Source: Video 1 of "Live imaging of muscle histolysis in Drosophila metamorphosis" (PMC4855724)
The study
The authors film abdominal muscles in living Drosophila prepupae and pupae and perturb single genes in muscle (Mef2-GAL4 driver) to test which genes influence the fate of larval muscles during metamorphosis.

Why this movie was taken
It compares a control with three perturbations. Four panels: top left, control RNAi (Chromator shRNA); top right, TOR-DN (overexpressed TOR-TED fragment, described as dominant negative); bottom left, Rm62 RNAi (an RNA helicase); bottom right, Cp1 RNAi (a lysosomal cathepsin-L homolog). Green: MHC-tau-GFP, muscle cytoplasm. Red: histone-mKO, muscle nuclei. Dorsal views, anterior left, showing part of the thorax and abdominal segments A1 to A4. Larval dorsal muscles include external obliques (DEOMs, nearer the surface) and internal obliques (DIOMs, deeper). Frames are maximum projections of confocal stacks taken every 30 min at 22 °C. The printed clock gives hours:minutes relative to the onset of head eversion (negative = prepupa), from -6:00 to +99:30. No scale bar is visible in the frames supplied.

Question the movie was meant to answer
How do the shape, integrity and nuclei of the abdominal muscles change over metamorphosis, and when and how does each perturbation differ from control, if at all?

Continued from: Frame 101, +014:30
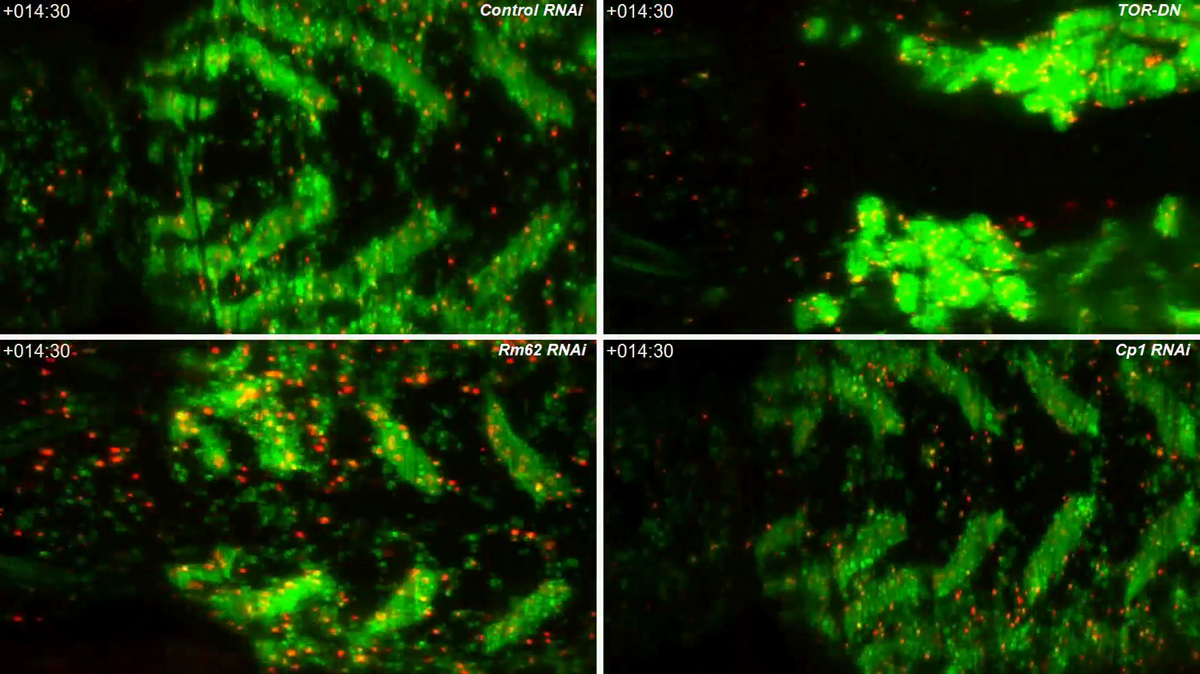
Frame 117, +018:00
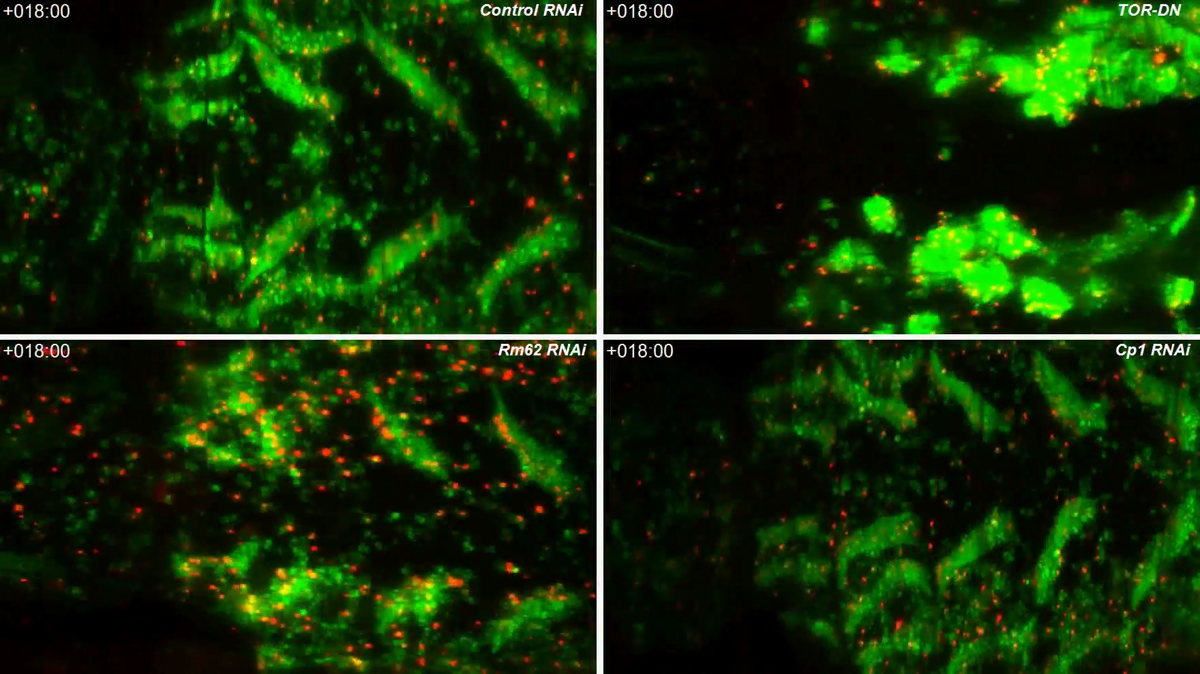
The TOR-DN muscles have gone from retracting to fragmenting. Between about +15:00 and +16:30 the anterior cluster separates into compact, rounded MHC-tau-GFP bodies, and small nuclei now lie outside them, suggesting the syncytia are breaking up. The posterior haze sharpens into a speckled strand, so at least part of it was probably residual muscle rather than leaked reporter. No orderly internal oblique series appears.

Rm62 RNAi internal obliques are also losing integrity. Anterior bands dissolve into granular, nucleated clumps and posterior ones become thin or ragged, which is more than the slender atrophy I suggested earlier and could mean fibre degeneration.

Control and Cp1 RNAi bands stay in series but narrow, with tapered ends, consistent with remodelling atrophy (from other work, DIOMs shrink through autophagy). In the control, a lump at one band's medial end separates by about +17:00, rounds up and loosens near the midline. It may be a lingering DEOM remnant or a shed piece of the fibre.

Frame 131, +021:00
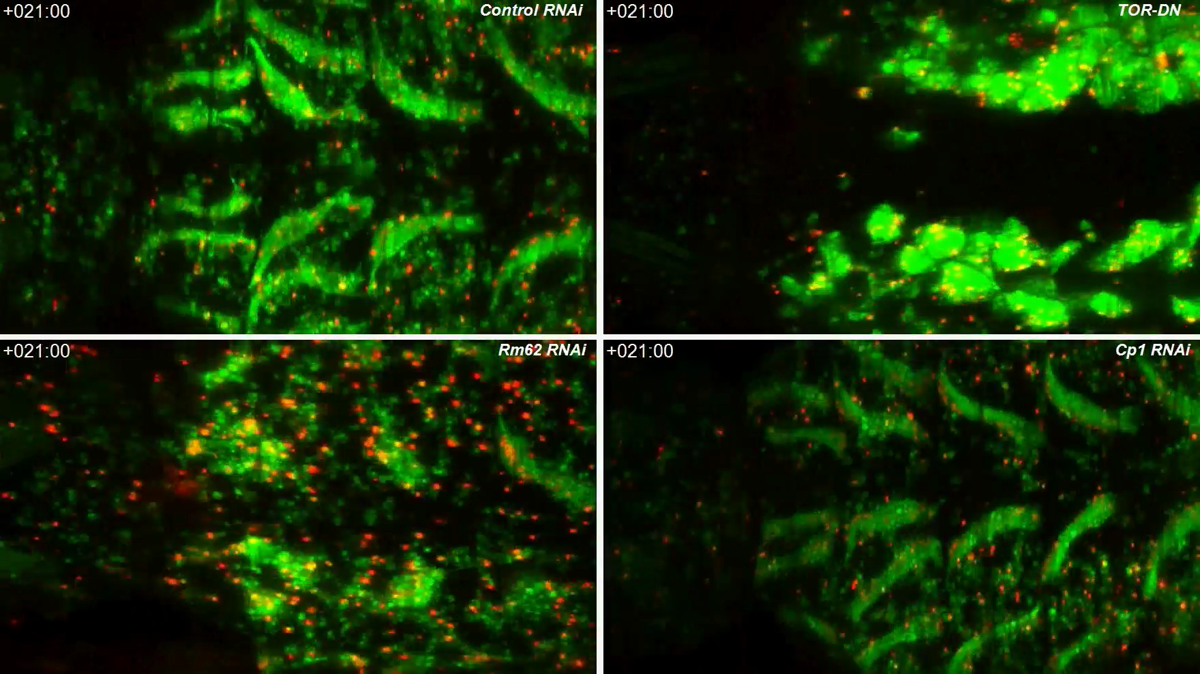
The control and Cp1 RNAi internal obliques are rotating and reshaping rather than dying. Their medial parts swing toward the body axis and straight bands become smooth arcs, while MHC-tau-GFP stays continuous and nuclei remain along them. Control fibres lie at roughly 50° to the body axis at +14:30 but nearer 30° now. From other work, internal obliques rotate toward the midline and lengthen by about 40% over the first 25 h after head eversion [PMC4785973]. Tendon cells shifting within the remodelling epidermis, or fibre ends extending and reattaching, could do this; neither is labelled. The control's midline lump loosens into granules by +21:00, suggesting debris dispersal. Cp1 fibres turn as well, matching control on one side and remaining steeper on the other, partly because they started steeper, so its knockdown has no clear effect yet.

Rm62 RNAi muscles keep disintegrating, with bands breaking into granular MHC and scattered large nuclei. The most posterior fibre on one side still holds together and bends like its control counterparts, so degeneration is uneven and remodelling can start before a fibre fails.

In TOR-DN, the speckled posterior strand thickens into a nucleated block and separates from the anterior cluster, so it is condensing muscle, not leaked reporter. Many nuclei still overlap the rounded bodies, so nuclear loss is only partial, and arcs like the control's are absent.

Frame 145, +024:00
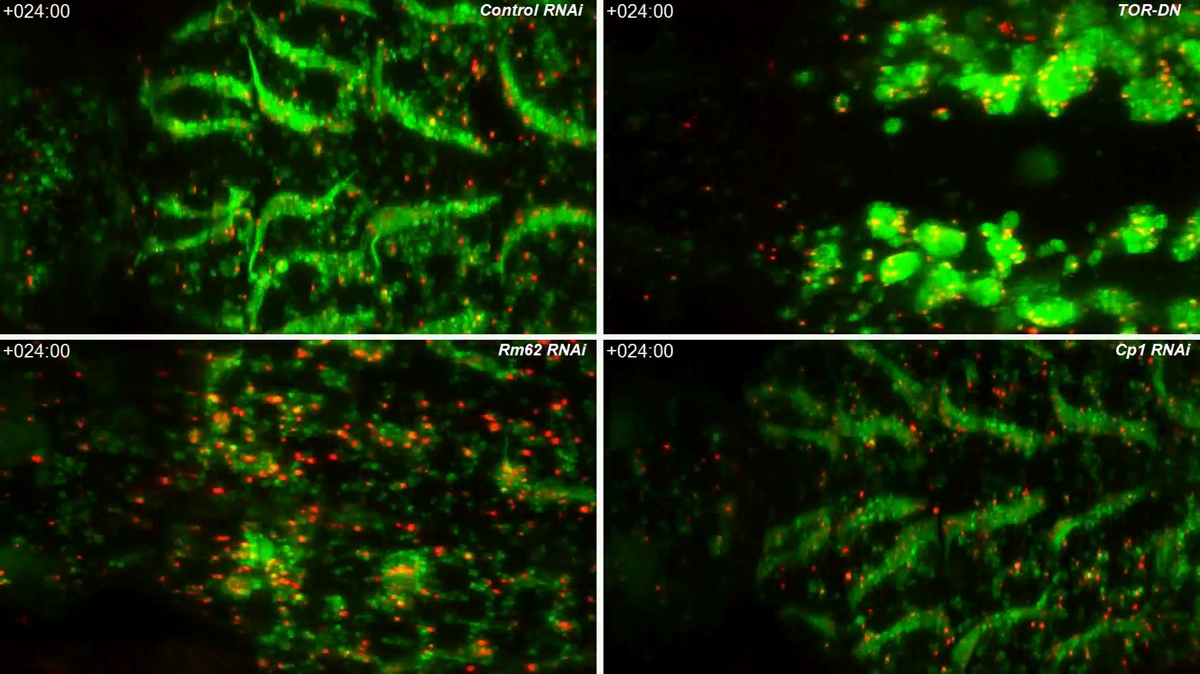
The control internal obliques keep remodelling, thinning most at their ends. Their middles stay thicker and nucleated, while several lateral ends draw out into thin, curved MHC-tau-GFP threads and medial ends sharpen into points. These threads match the extensions perpendicular to the midline that form as internal obliques rotate [PMC4785973]; an attachment that still holds while the fibre body moves away would produce them, with atrophy adding to the thinness. The loose midline lump disperses by about +22:00, supporting debris rather than a living fibre.

Cp1 RNAi fibres follow the same bending but look dimmer, more granular and blunter-ended. That may be an early hint of impaired lysosomal turnover, though this animal has been dimmer from the start and focus could contribute.

In Rm62 RNAi, the posterior fibre that had held together now fails, shrinking to a nucleated knot with a thin remnant by +24:00. Other clumps also shrink, leaving many nuclei with little MHC around them, so degeneration is becoming general.

In TOR-DN, the remaining continuous mass splits into rounded bodies, many with nuclei at their edges. A dim, blurred body appears in the midline from about +22:30, probably a drifting, out-of-focus fragment.

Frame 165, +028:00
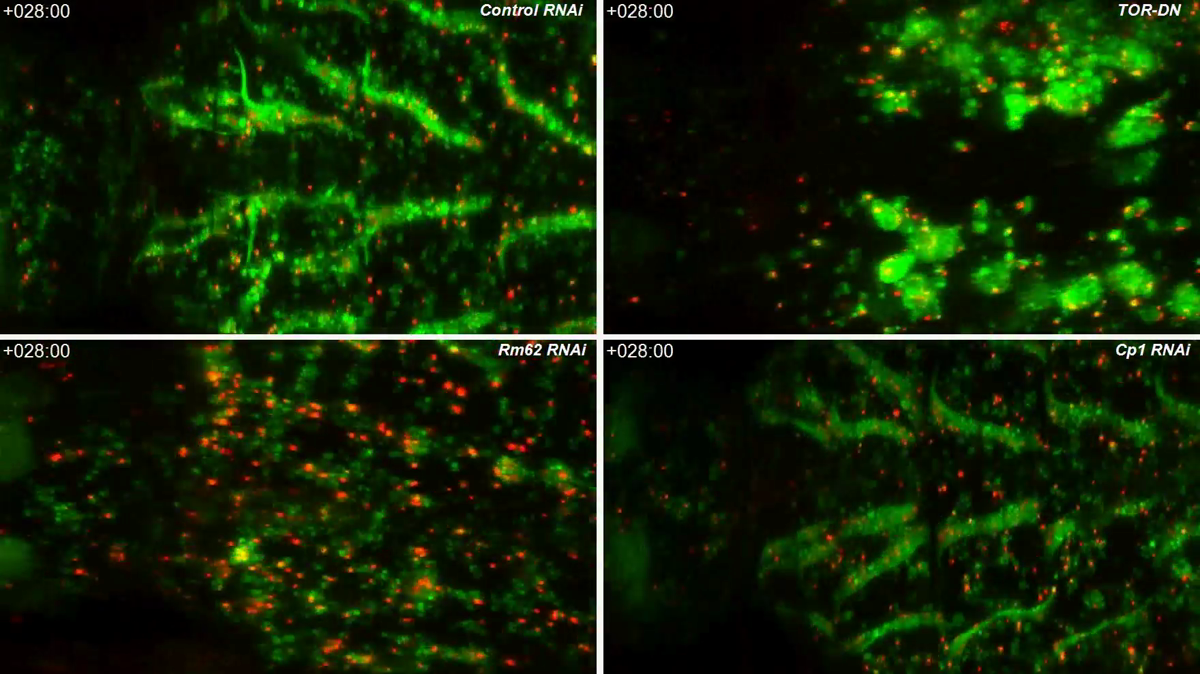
The TOR-DN muscle bodies are now splitting into progressively smaller pieces. Posteriorly, one rounded body becomes a grape-like cluster and then scatters by about +27:30, while a chain of bodies farther forward breaks up similarly. Many pieces still carry nuclei, so these are probably sarcolytes (membrane-bound muscle fragments) rather than leaking syncytia. The midline body sharpens as it drifts sideways and backward beside the remaining posterior mass, supporting a loose fragment.

In Rm62 RNAi, the last large clumps disperse, leaving small MHC-positive specks among large nuclei. No recognisable internal oblique remains in view, and nuclei are outlasting the contractile cytoplasm.

Control fibres keep thinning, and several medial ones straighten toward the body axis, while one anterior fibre fades. Cp1 RNAi fibres stay dim but continuous, and their ends now taper as in control, weakening my earlier hint of a blunt-ended defect. Dim rounded masses sharpen in the Rm62 and Cp1 thorax, perhaps developing flight muscles switching on MHC-tau-GFP.

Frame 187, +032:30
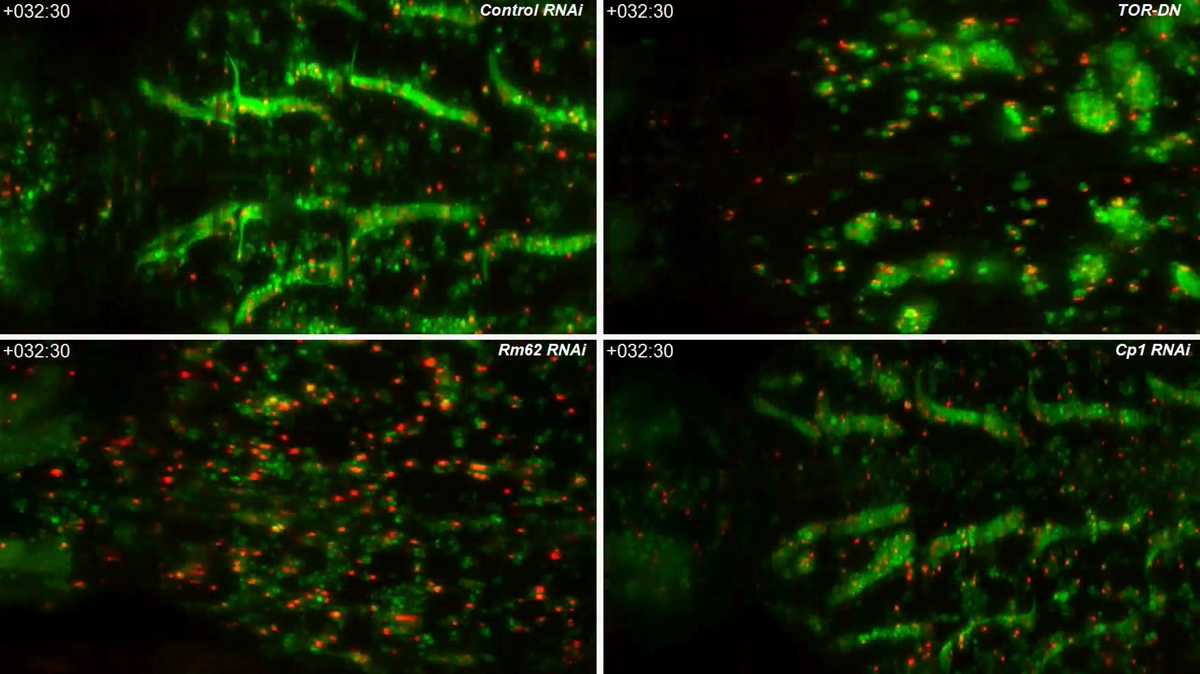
The control internal obliques continue remodelling as intact fibres. Their MHC-tau-GFP outlines become smoother and lie closer to the body axis, while most keep drawn-out ends. One arm of an anterior loop fades by about +31:00, suggesting loss of a thin fibre or branch, and loose specks thin out, consistent with debris clearance.

In TOR-DN, the rounded muscle bodies wear down gradually. They shrink as small pieces, many with a nucleus, spread into the surrounding space and midline, supporting continued sarcolyte shedding. The drifting midline body joins the posterior debris and breaks up by +32:30.

Rm62 nuclei and MHC specks disperse more evenly, so the debris is loose but not yet cleared. Broad thoracic blocks sharpen in Rm62, strengthening the flight-muscle interpretation and suggesting that knockdown does not block all muscle formation.

Cp1 RNAi also loses an anterior loop, while a neighbouring fibre's anterior end rounds into a clump. Its surviving fibres look broader, dimmer and more granular than control, reviving the possibility of impaired remodelling.

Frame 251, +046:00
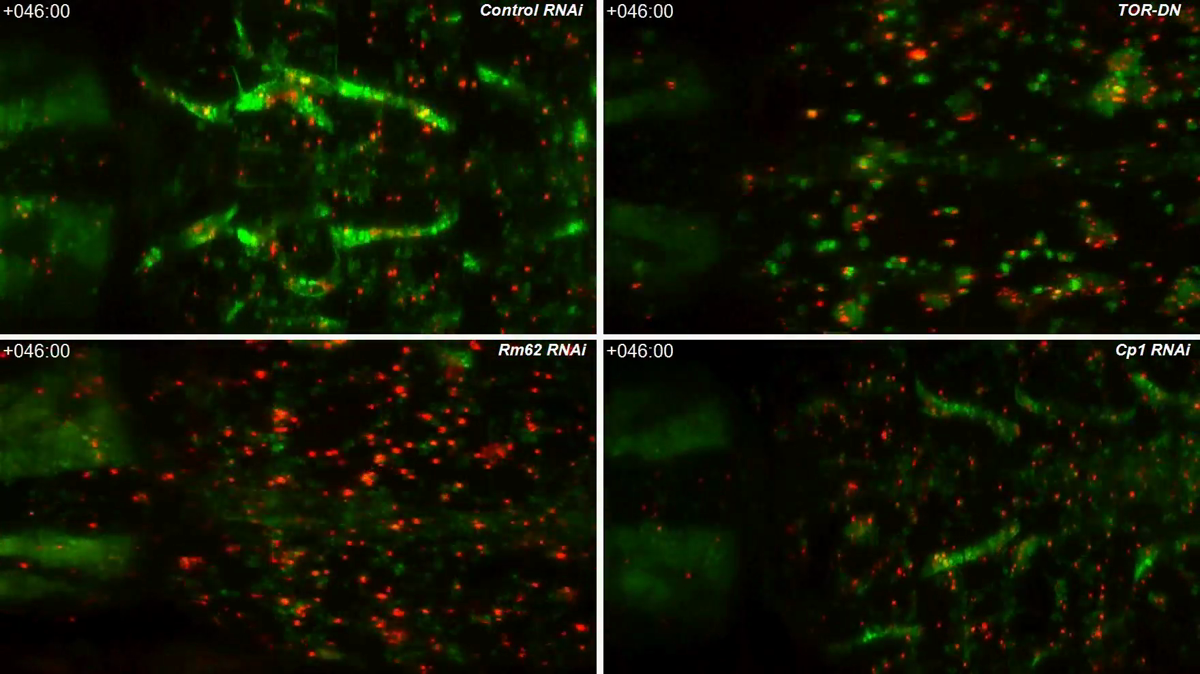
The control internal obliques reach a thin, uneven state while their nuclei gather in the middle. From about +40:00 to +46:00, several medial fibres hold packed nuclei at mid-length, with an MHC-dense, nucleus-poor pole at one end. From other work, myonuclei migrate away from the fibre poles from about +40 h to form one or two central clusters [PMC4785973], which fits. The most posterior fibres lose visible MHC along their middles, while both ends stay in place. That argues against detachment and recoil, and favours extreme thinning or a midsection sagging out of the imaged depth. A lateral fibre is similarly reduced to remnants by about +43:30.

Cp1 RNAi loses more. Its anterior fibres fade or clump from about +37:00, leaving a few thin, dim fibres. The clearest survivor has nuclei crowded toward its lateral end and no central cluster, consistent with the failed nuclear migration reported after Cp1 RNAi [PMC4785973]. This strengthens the case for impaired maintenance, perhaps through faulty lysosomal turnover, but not for a block in fibre loss.

In TOR-DN, the large sarcolyte clusters dim and shrink, mostly by +41:30, with nuclei often left around their edges; one posterior cluster persists. In Rm62 RNAi, MHC specks fade while large nuclei remain, so contractile proteins disappear before chromatin.

Paired thoracic blocks now show in all four animals, supporting developing flight muscle and indicating that none of the perturbations wholly prevents its formation. A faint midline strip in TOR-DN may be the dorsal vessel.

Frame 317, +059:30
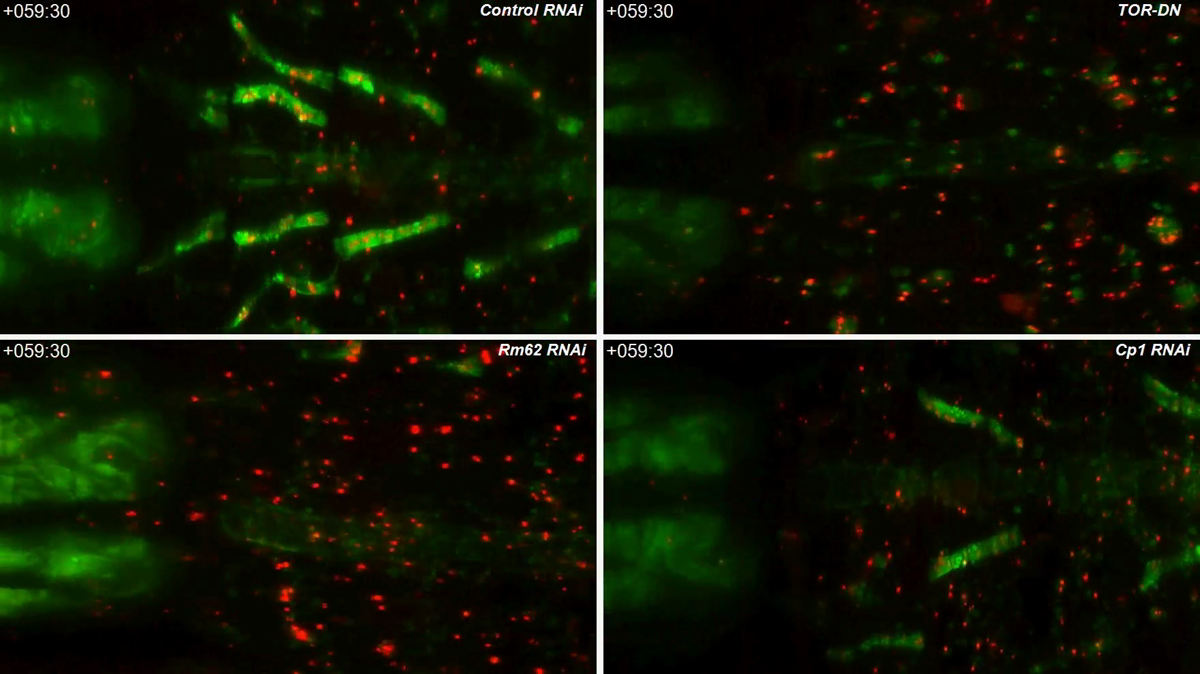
The control internal obliques are consolidating. Ragged spindles become smooth, blunt-ended, segment-length bands, the lateral threads largely disappear, and by about +57:30 neighbouring segments' fibres separate more clearly. Their nuclei spread out from the middle along the fibre, reversing the earlier clustering, as expected for the polar migration that follows it [PMC4785973]. Fibres probably firm up their attachments and begin to recover from atrophy. The posterior fibres still show mainly their two ends, but these hold their places on a common line and their dim middles are starting to reappear, so the fibre is probably continuous.

Cp1 RNAi keeps losing fibres: one posterior medial fibre dwindles to a few nuclei and is gone by about +59:30, and its partner across the midline fades. The remaining fibres are straighter and cleaner-edged but still dimmer than control, so collapse is continuing unevenly.

Around them, MHC-positive debris fades, mostly after about +53:00. TOR-DN's last sarcolyte clusters shrink to isolated bodies, and in Rm62 RNAi nuclei still outlast MHC, though they thin out too. Fibre-like pieces at Rm62's lateral edge may be surviving muscle.

A midline MHC strip emerges in all four, with a tube-like outline in Rm62 and cross-bands in control, strengthening the dorsal vessel interpretation. Flight-muscle blocks brighten, showing fibre texture in Rm62; TOR-DN's stay dimmest.

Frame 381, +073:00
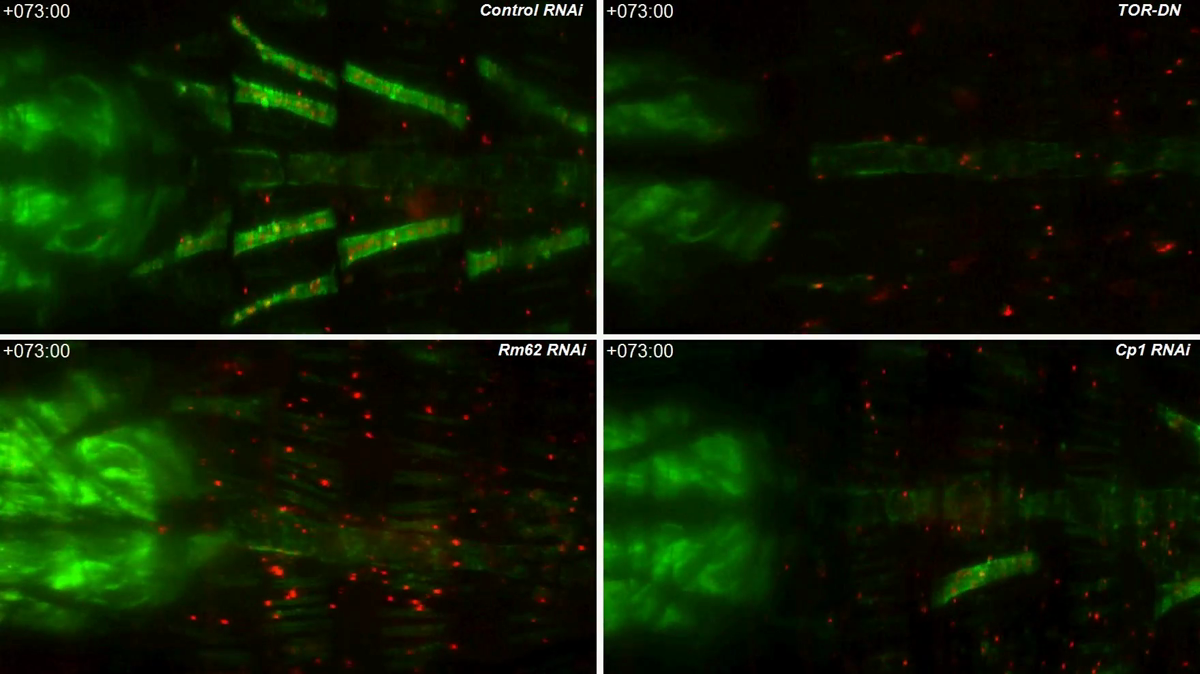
The control internal obliques have re-formed as temporary pupal muscles while a new set of muscles appears around them. The posterior fibres refill between their fixed ends by about +63:00 to +66:00. Kinked lateral fibres straighten and thicken into blunt-ended, segment-length bands, most clearly by +70:30, and nuclei now run in a file along the fibre midline. This fits late thickening after polar migration of the nuclei and restored tension between attachments.

In Rm62 RNAi, thin parallel MHC-tau-GFP fibres appear in segmental rows from about +64:00. Fainter rows show in control and Cp1. These are probably adult abdominal muscles built from myoblasts, so Rm62 knockdown destroys larval muscle without preventing new myogenesis. The lateral pieces I thought might survive in Rm62 are gone by about +70:30.

Cp1 RNAi loses two more fibres by about +68:30, one on each side of the midline, so its losses stretch over more than a day. From other work, two thirds of internal obliques died after Cp1 RNAi, at +55 ± 13 h on average [PMC4785973]. One broad fibre persists, with others at the posterior edge.

TOR-DN's last sarcolytes and many nuclei clear, mostly after +66:30, exposing a sharp dorsal vessel. Adult rows are at most barely detectable there, perhaps delayed or too dim. Flight muscle brightens, most strongly in Rm62.

